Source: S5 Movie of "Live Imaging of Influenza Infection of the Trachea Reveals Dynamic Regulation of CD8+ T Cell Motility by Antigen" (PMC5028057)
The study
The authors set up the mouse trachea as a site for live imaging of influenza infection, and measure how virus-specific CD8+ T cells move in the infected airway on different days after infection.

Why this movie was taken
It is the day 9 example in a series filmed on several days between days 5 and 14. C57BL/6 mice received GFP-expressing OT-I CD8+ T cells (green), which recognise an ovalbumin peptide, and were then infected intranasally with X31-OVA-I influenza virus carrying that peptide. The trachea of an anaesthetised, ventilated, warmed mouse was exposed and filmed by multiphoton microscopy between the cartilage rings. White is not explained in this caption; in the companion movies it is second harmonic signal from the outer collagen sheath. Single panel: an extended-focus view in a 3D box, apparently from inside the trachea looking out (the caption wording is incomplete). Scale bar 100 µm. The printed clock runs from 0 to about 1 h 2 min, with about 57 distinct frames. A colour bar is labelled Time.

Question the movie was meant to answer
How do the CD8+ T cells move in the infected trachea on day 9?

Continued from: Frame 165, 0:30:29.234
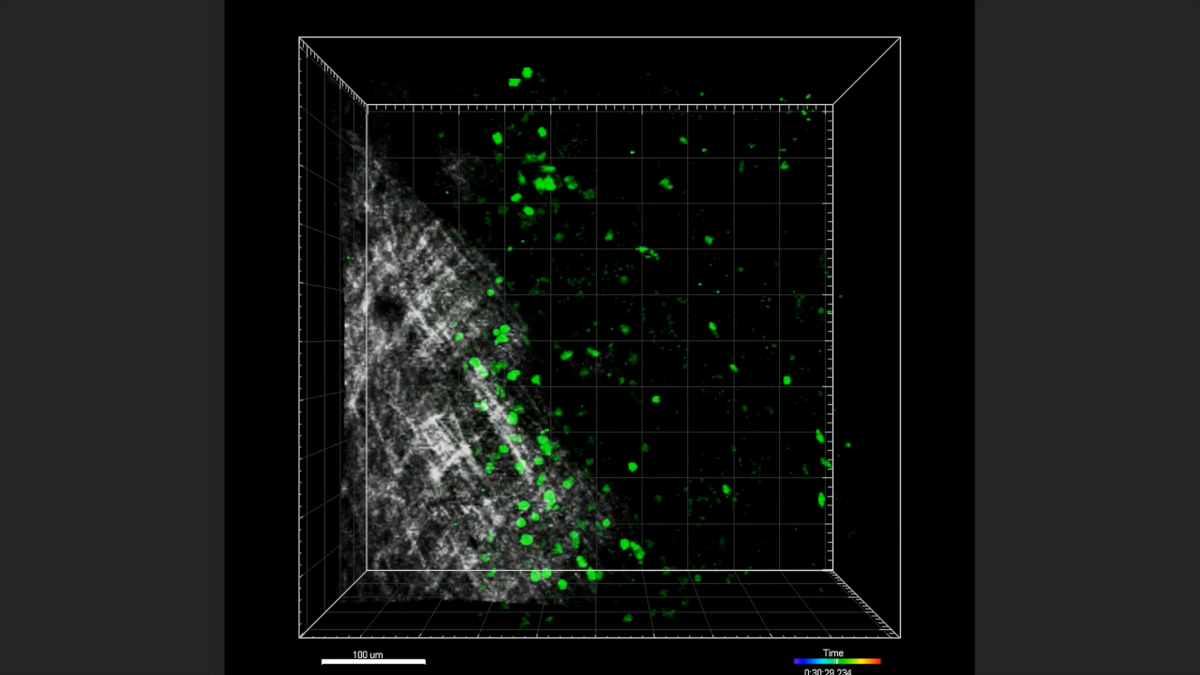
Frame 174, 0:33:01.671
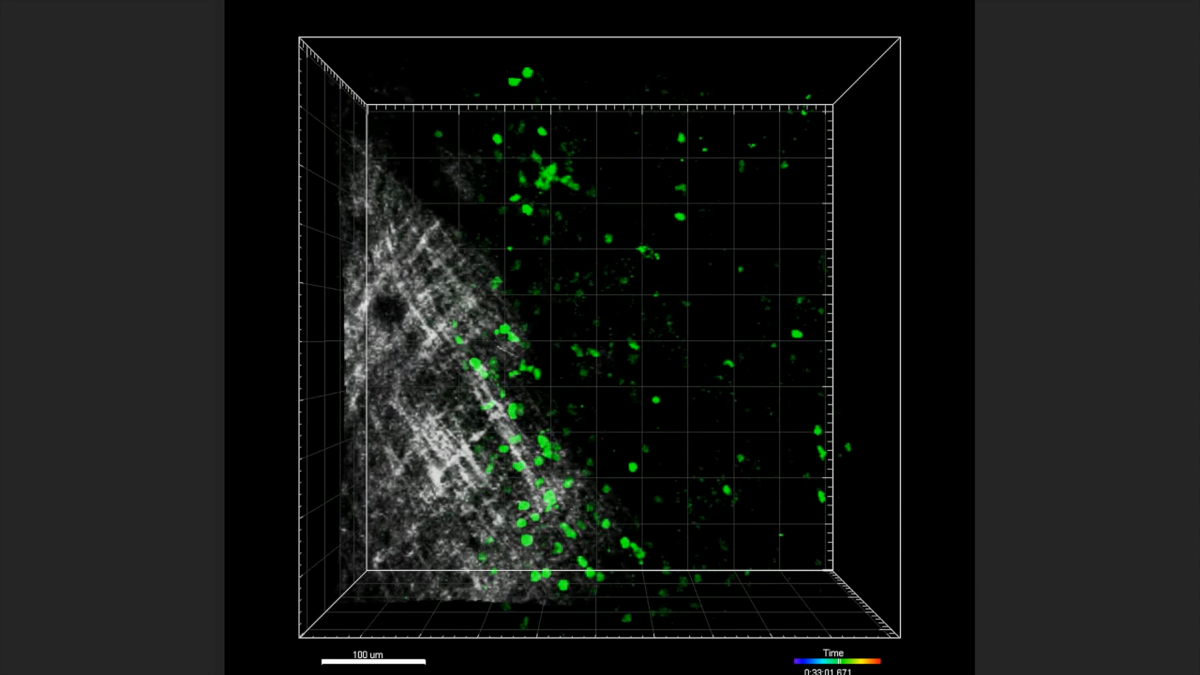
The OT-I cells keep rearranging locally while many neighbours stay fixed. Beyond the upper collagen, the loosened gathering draws into one compact, branched clump, with cells stretched against each other in overlapping outlines. This renewed packing at the same site favours local retention over chance collision, though antigen, chemokine and confinement remain possible causes.

In the upper crowded band, the knot first tightens, and then the large crawling cell slides around its rounded neighbour to the far side, elongated and still beside it at the end. Moving across a neighbour's surface while that neighbour stays still fits scanning or squeezing past. Just below, a rounded cell gives way to narrow bodies bridging toward its neighbour, probably cells squeezing through shared gaps.

In the probable mucosa, a cell appears to travel about 30 µm in the first half and then nearly stops. That would be over 20 µm/min, unusually fast here, so replacement from another depth is possible. Farther out, one cell vanishes as another appears about 45 µm away in the second half, which, like the earlier swap, is hard to explain by crawling. Cells at the far edge shift little, and the beaded body and several rounded cells stay fixed.

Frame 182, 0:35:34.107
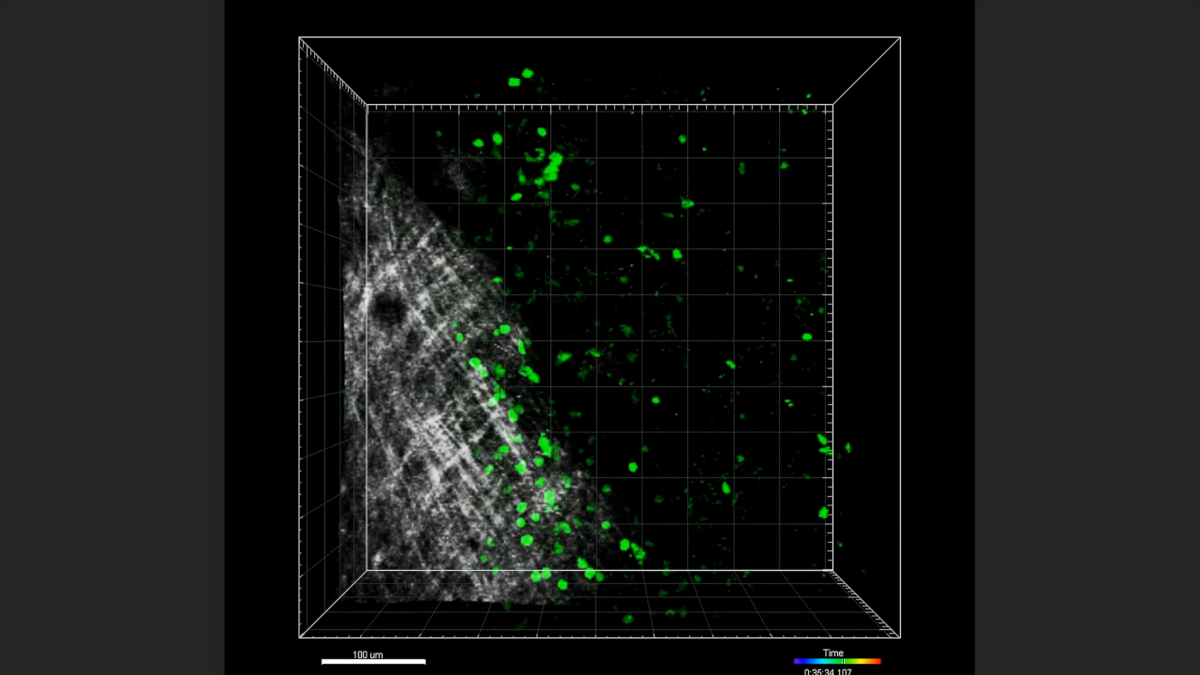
The OT-I cells still combine local crawling with retention. At the edge farthest from the collagen, one cell travels about 17 µm in 2.5 minutes, faster in the first half, while two neighbours just above close up and then stay in contact, forming an angular pair. That fits intermittent crawling with brief mutual contact.

Beyond the upper collagen, the branched clump draws into a stout, elongated body with a curved cell beside it. A cell on its lower side vanishes in the second half as another appears about 80 µm away, too far for the same cell to have crawled. The site still holds cells, but its membership may turn over, probably partly through depth.

At the upper collagen margin, the large cell that had slid around its rounded neighbour now leaves it and lengthens along the tissue edge, so that contact lasted only a few minutes; a second cell below it stretches the same way. Both fit squeezing through a narrow space. In the probable mucosa, two cells lose their places in the second half while an elongated one appears nearby and another beside the beaded body; their identities cannot be traced. Most rounded cells low in the band remain fixed.

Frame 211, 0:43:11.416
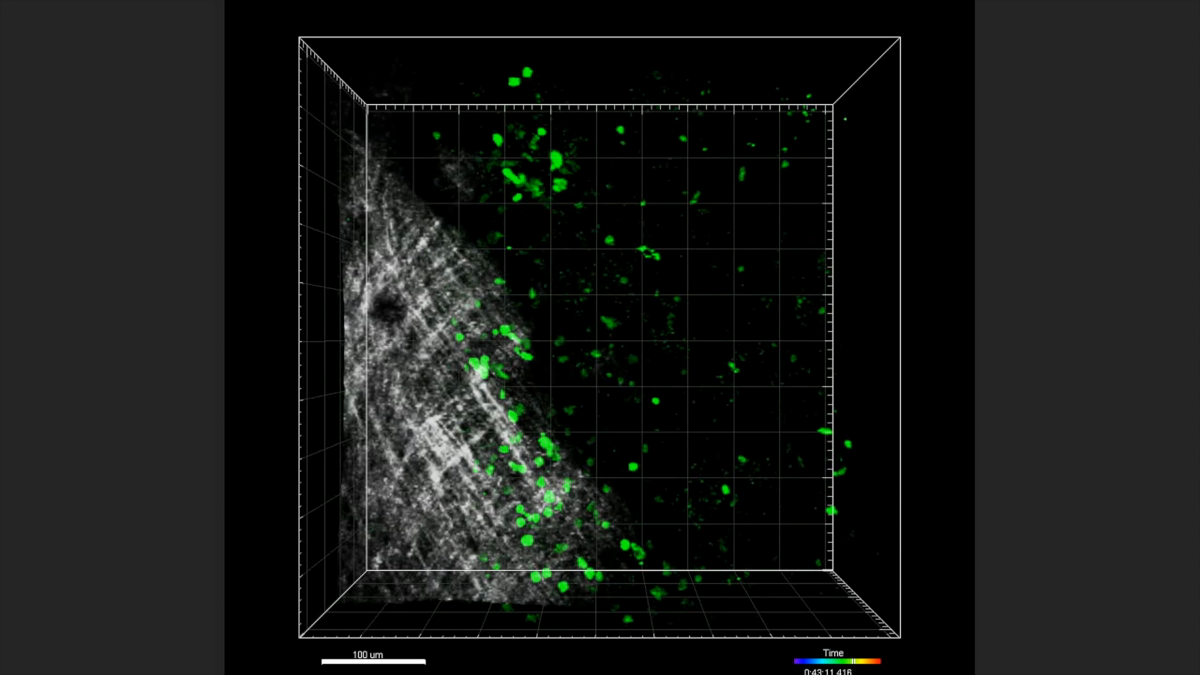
The OT-I cells crawl over short distances and gather at local sites, while many others stay put. In front of the striped bundle, one cell seems to creep about 20–25 µm toward the bundle's upper end at roughly 4–5 µm/min, then packs against cells already there into a knot still present at the end. Chemokine, an antigen-bearing cell or simple crowding could draw them together; guidance by the fibres is less certain, because most cells here lie on the airway side of the sheath and overlap it only in projection.

Along the nearby collagen margin, cells first stretch into an arc, then one shortens about 20 µm higher up, consistent with extension followed by rear contraction. Low in the band, small bodies appear between three settled cells and stay, linking them into a row, either arriving cells or extended processes.

Beyond the upper collagen, the stout body breaks up into a loose ring of cells around a smaller core, so its tight packing was temporary but the site still retains cells. At the far edge, the angular pair comes apart, another contact lasting only minutes. The cell beside the beaded body disappears early, probably through depth, while the beaded body and several rounded mucosal cells remain fixed.

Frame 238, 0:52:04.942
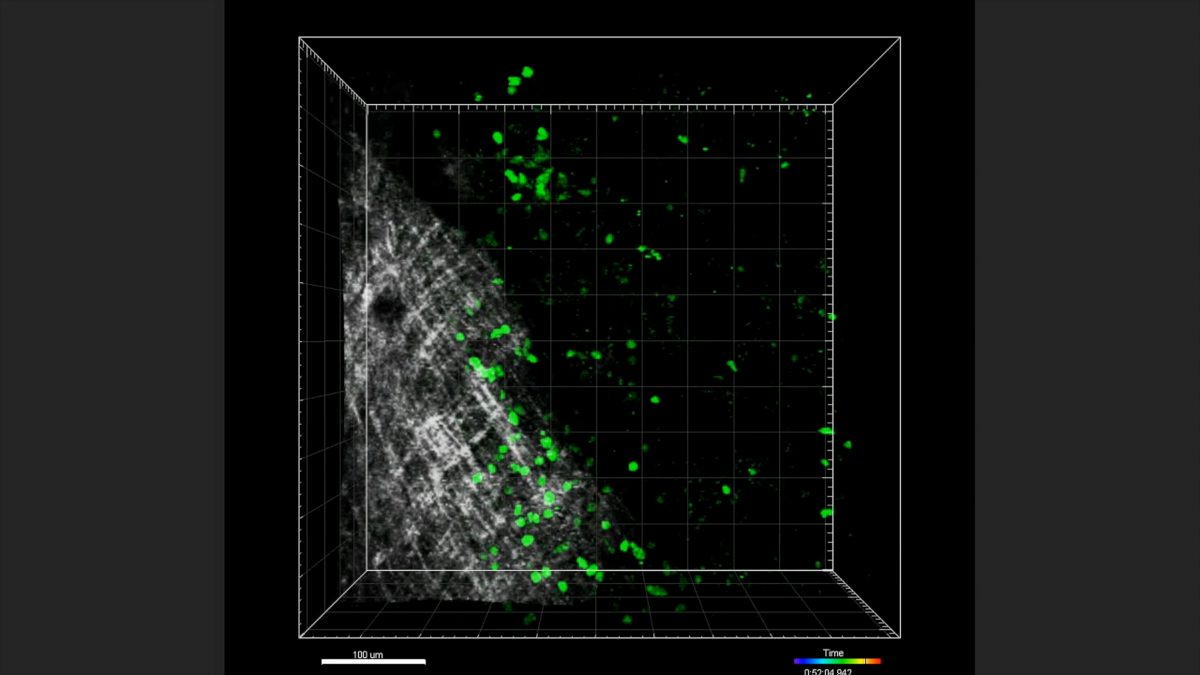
The OT-I cells mostly hold their local positions over these nine minutes, with movement back and forth inside small territories outweighing travel. The clearest case is at the far edge: one cell crosses about 16 µm, returns, and sets out again, lengthening as it crosses and rounding up at each end. Its nearest neighbour stays fixed, so this is the cell's own movement rather than sway of the tissue. A second cell farther along makes a similar trip and starts its return later. This fits surveillance of one small patch, although the edge of the volume may hide part of each trip.

The knot at the upper end of the striped bundle persists, although its cells spread into a short row. This contact outlasts most of the earlier ones in the band, so something may be retaining them: adhesion, chemokine or an unlabelled antigen-bearing cell. Nearby, the arc at the collagen margin opens into separate cells. Beyond the upper collagen, the gathering's core first lengthens, then breaks up and repacks about 20 µm away, again turning over without dispersing.

Two cells become prominent in the probable mucosa beside the collagen, but dim signal was already there, so a depth change could explain them. Several rounded mucosal cells and the beaded body barely move.

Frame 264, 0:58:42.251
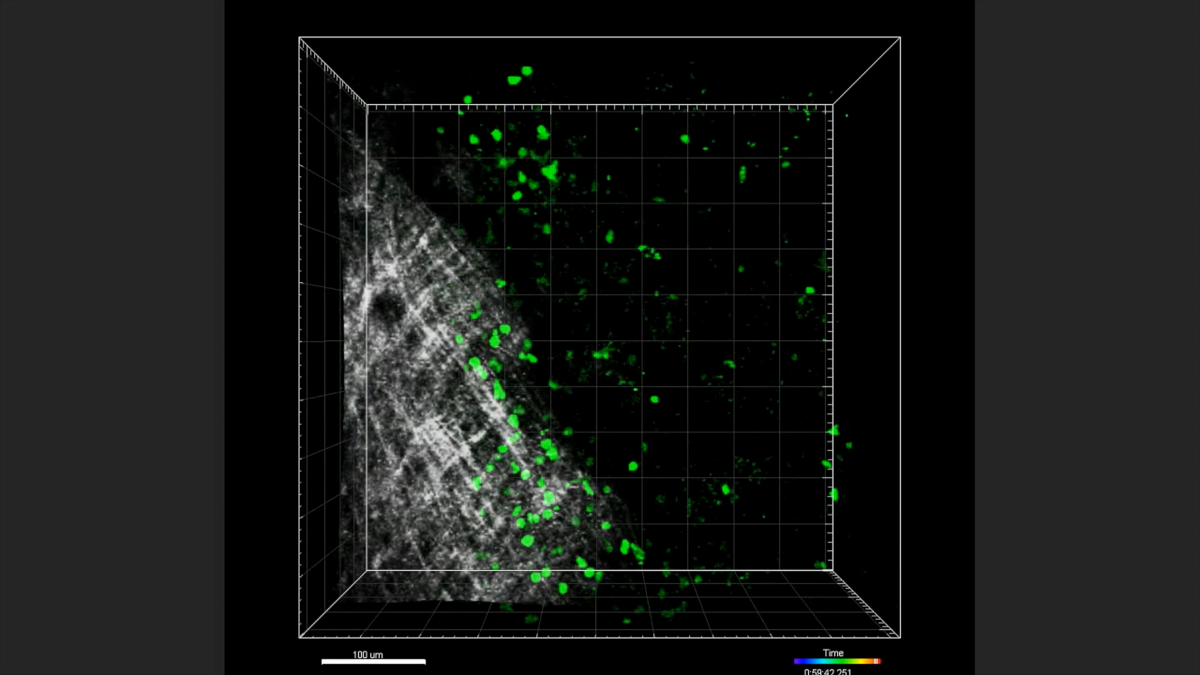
The OT-I cells combine short bursts with back-and-forth movement at the far edge while most neighbours hold position over about 7.6 minutes. One cell there appears to move nearly 30 µm toward the mucosal interior within the first 76 seconds, over 20 µm/min, and then stays put for the rest of the interval; that is unusually fast here, so replacement from another depth is possible. Farther along that edge, the shuttling cell makes another round trip of about 16 µm, and a third cell moves about 17 µm, mostly mid-interval, and stops. Such asynchronous movements fit individual motility better than tissue drift.

At the upper end of the striped bundle, the knot partly opens: in the second half a cell lengthens and ends about 15–20 µm from its former place, while two others remain. Retention there was therefore temporary for some members. The cell stretches parallel to the bundle, but overlap in the flattened view does not show that it touches the fibres.

Beyond the upper collagen, the gathering repeatedly packs and spreads, ending as a compact core with scattered cells. Several rounded mucosal cells and the beaded body remain fixed, so arrest lasting nearly an hour coexists with crawling; its cause is unlabelled.

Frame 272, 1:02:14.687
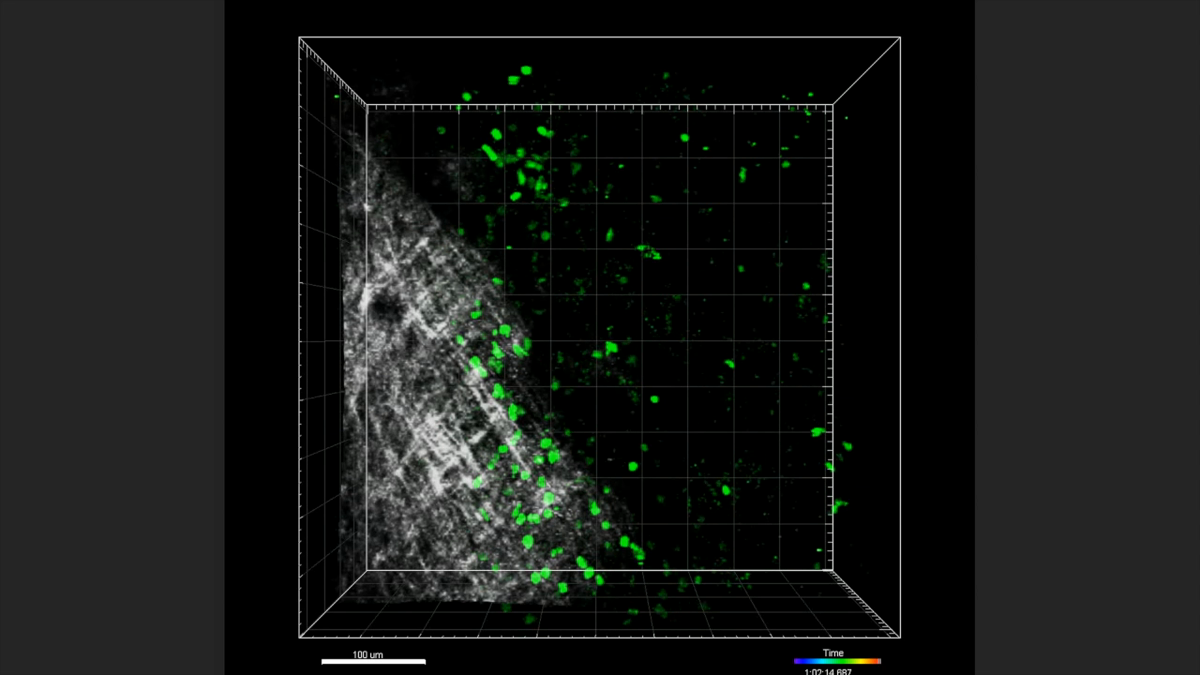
The OT-I cells end the hour as they began it, with a crawling minority among many settled neighbours; the printed clock runs from 0:59:42 to 1:02:14, so this step spans about 2.5 minutes. In the lower crowded band, an elongated cell travels about 20–25 µm along the collagen margin and rounds up, at roughly 9 µm/min. At the far edge, the shuttling cell crosses about 16 µm inward once more along its earlier path, while a neighbour shifts a similar distance along the edge, so drift alone cannot explain both.

Beyond the upper collagen, the gathering's compact core opens early. Late on, a nearby rounded cell gives way to an elongated one about 20 µm away, either a fast polarised burst or a replacement from another depth.

Most cells overlying the striped bundle, several rounded mucosal cells and the beaded body stay put. Such a mixture would fit local patrolling with retention after most virus is cleared, but antigen is unlabelled, so arrest cannot be equated with killing.

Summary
Influenza-infected airway cells display viral peptides on MHC class I. OT-I cells recognise one of them, enter the tracheal wall and search for targets, and antigen, adhesion or chemokine can slow or stop them. At 0:00 many were already there, crowded in a band overlying the collagen edge and scattered through the probable mucosa. The companion rotating view places most of them in a layer on the airway side of the sheath. Over the hour a minority crawled in bursts, typically 15–30 µm at about 3–10 µm/min, then paused or turned back. One cell at the far edge moved inward until 26:40, was heading back by 30:29, and later shuttled over about 16 µm. Many contacts in the crowded band lasted only minutes, though a knot in front of a collagen bundle formed by 43:11 and persisted at 52:05. Beyond the upper collagen, a gathering packed by 15:14, flattened by 26:40, formed a stout body by 35:34 and was loose at the end. About 25 of 86 bright cells present at the start kept their places almost throughout.

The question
Largely answered for this field, in projection. On day 9 the OT-I cells move actively but stay confined. About 70% of tracked steps were below 2 µm/min and about 20% above 3 µm/min, with little change over the hour and no shared direction. The frames at 0:00, 26:40 and 1:02:14 show the fixed cells; 26:40 to 30:29 shows a cell turning back; 43:11 to the end shows shuttling at the far edge. These are automatic flat-view tracks that cannot follow the fastest jumps; depth movement and crowding leave some identities uncertain. Measured the same way, the day 8 companion film was slower, averaging about 1.2 against 1.8 µm/min. One film per day cannot establish that difference, but it agrees with published work: low speed on day 8, then higher speed with continued confinement on day 9, read as rapid surveillance after virus clearance (PMC7444504). Nothing here shows whether stopped cells are engaging antigen.

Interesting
1. OT-I cells repeatedly packed and spread at one site beyond the upper collagen. It could be a local niche holding cells through residual antigen, chemokine or confinement. I am fairly sure of the gathering, unsure of the cause. Test: image antigen-presenting cells and a TCR-signalling or calcium reporter, and block MHC class I or chemokine receptors.

2. One cell at the far edge went to and fro over about 16 µm, with a period near 6 minutes for the last 24 minutes, while its nearest neighbour stayed fixed. It could be patrolling a small patch or moving inside a confined channel. I am confident of the movement, less so of its limits, because the edge of the volume may hide part of it. Test: film faster in a volume centred on such cells, with vessels, epithelium and antigen-bearing cells labelled.

3. A beaded GFP-bearing body in the mucosa stayed fixed throughout. It could be a dying T cell, fitting contraction of the response, or GFP-bearing debris, perhaps inside a phagocyte. I am sure it persisted, but not what it is. Test: add a death marker such as annexin V and label macrophages.

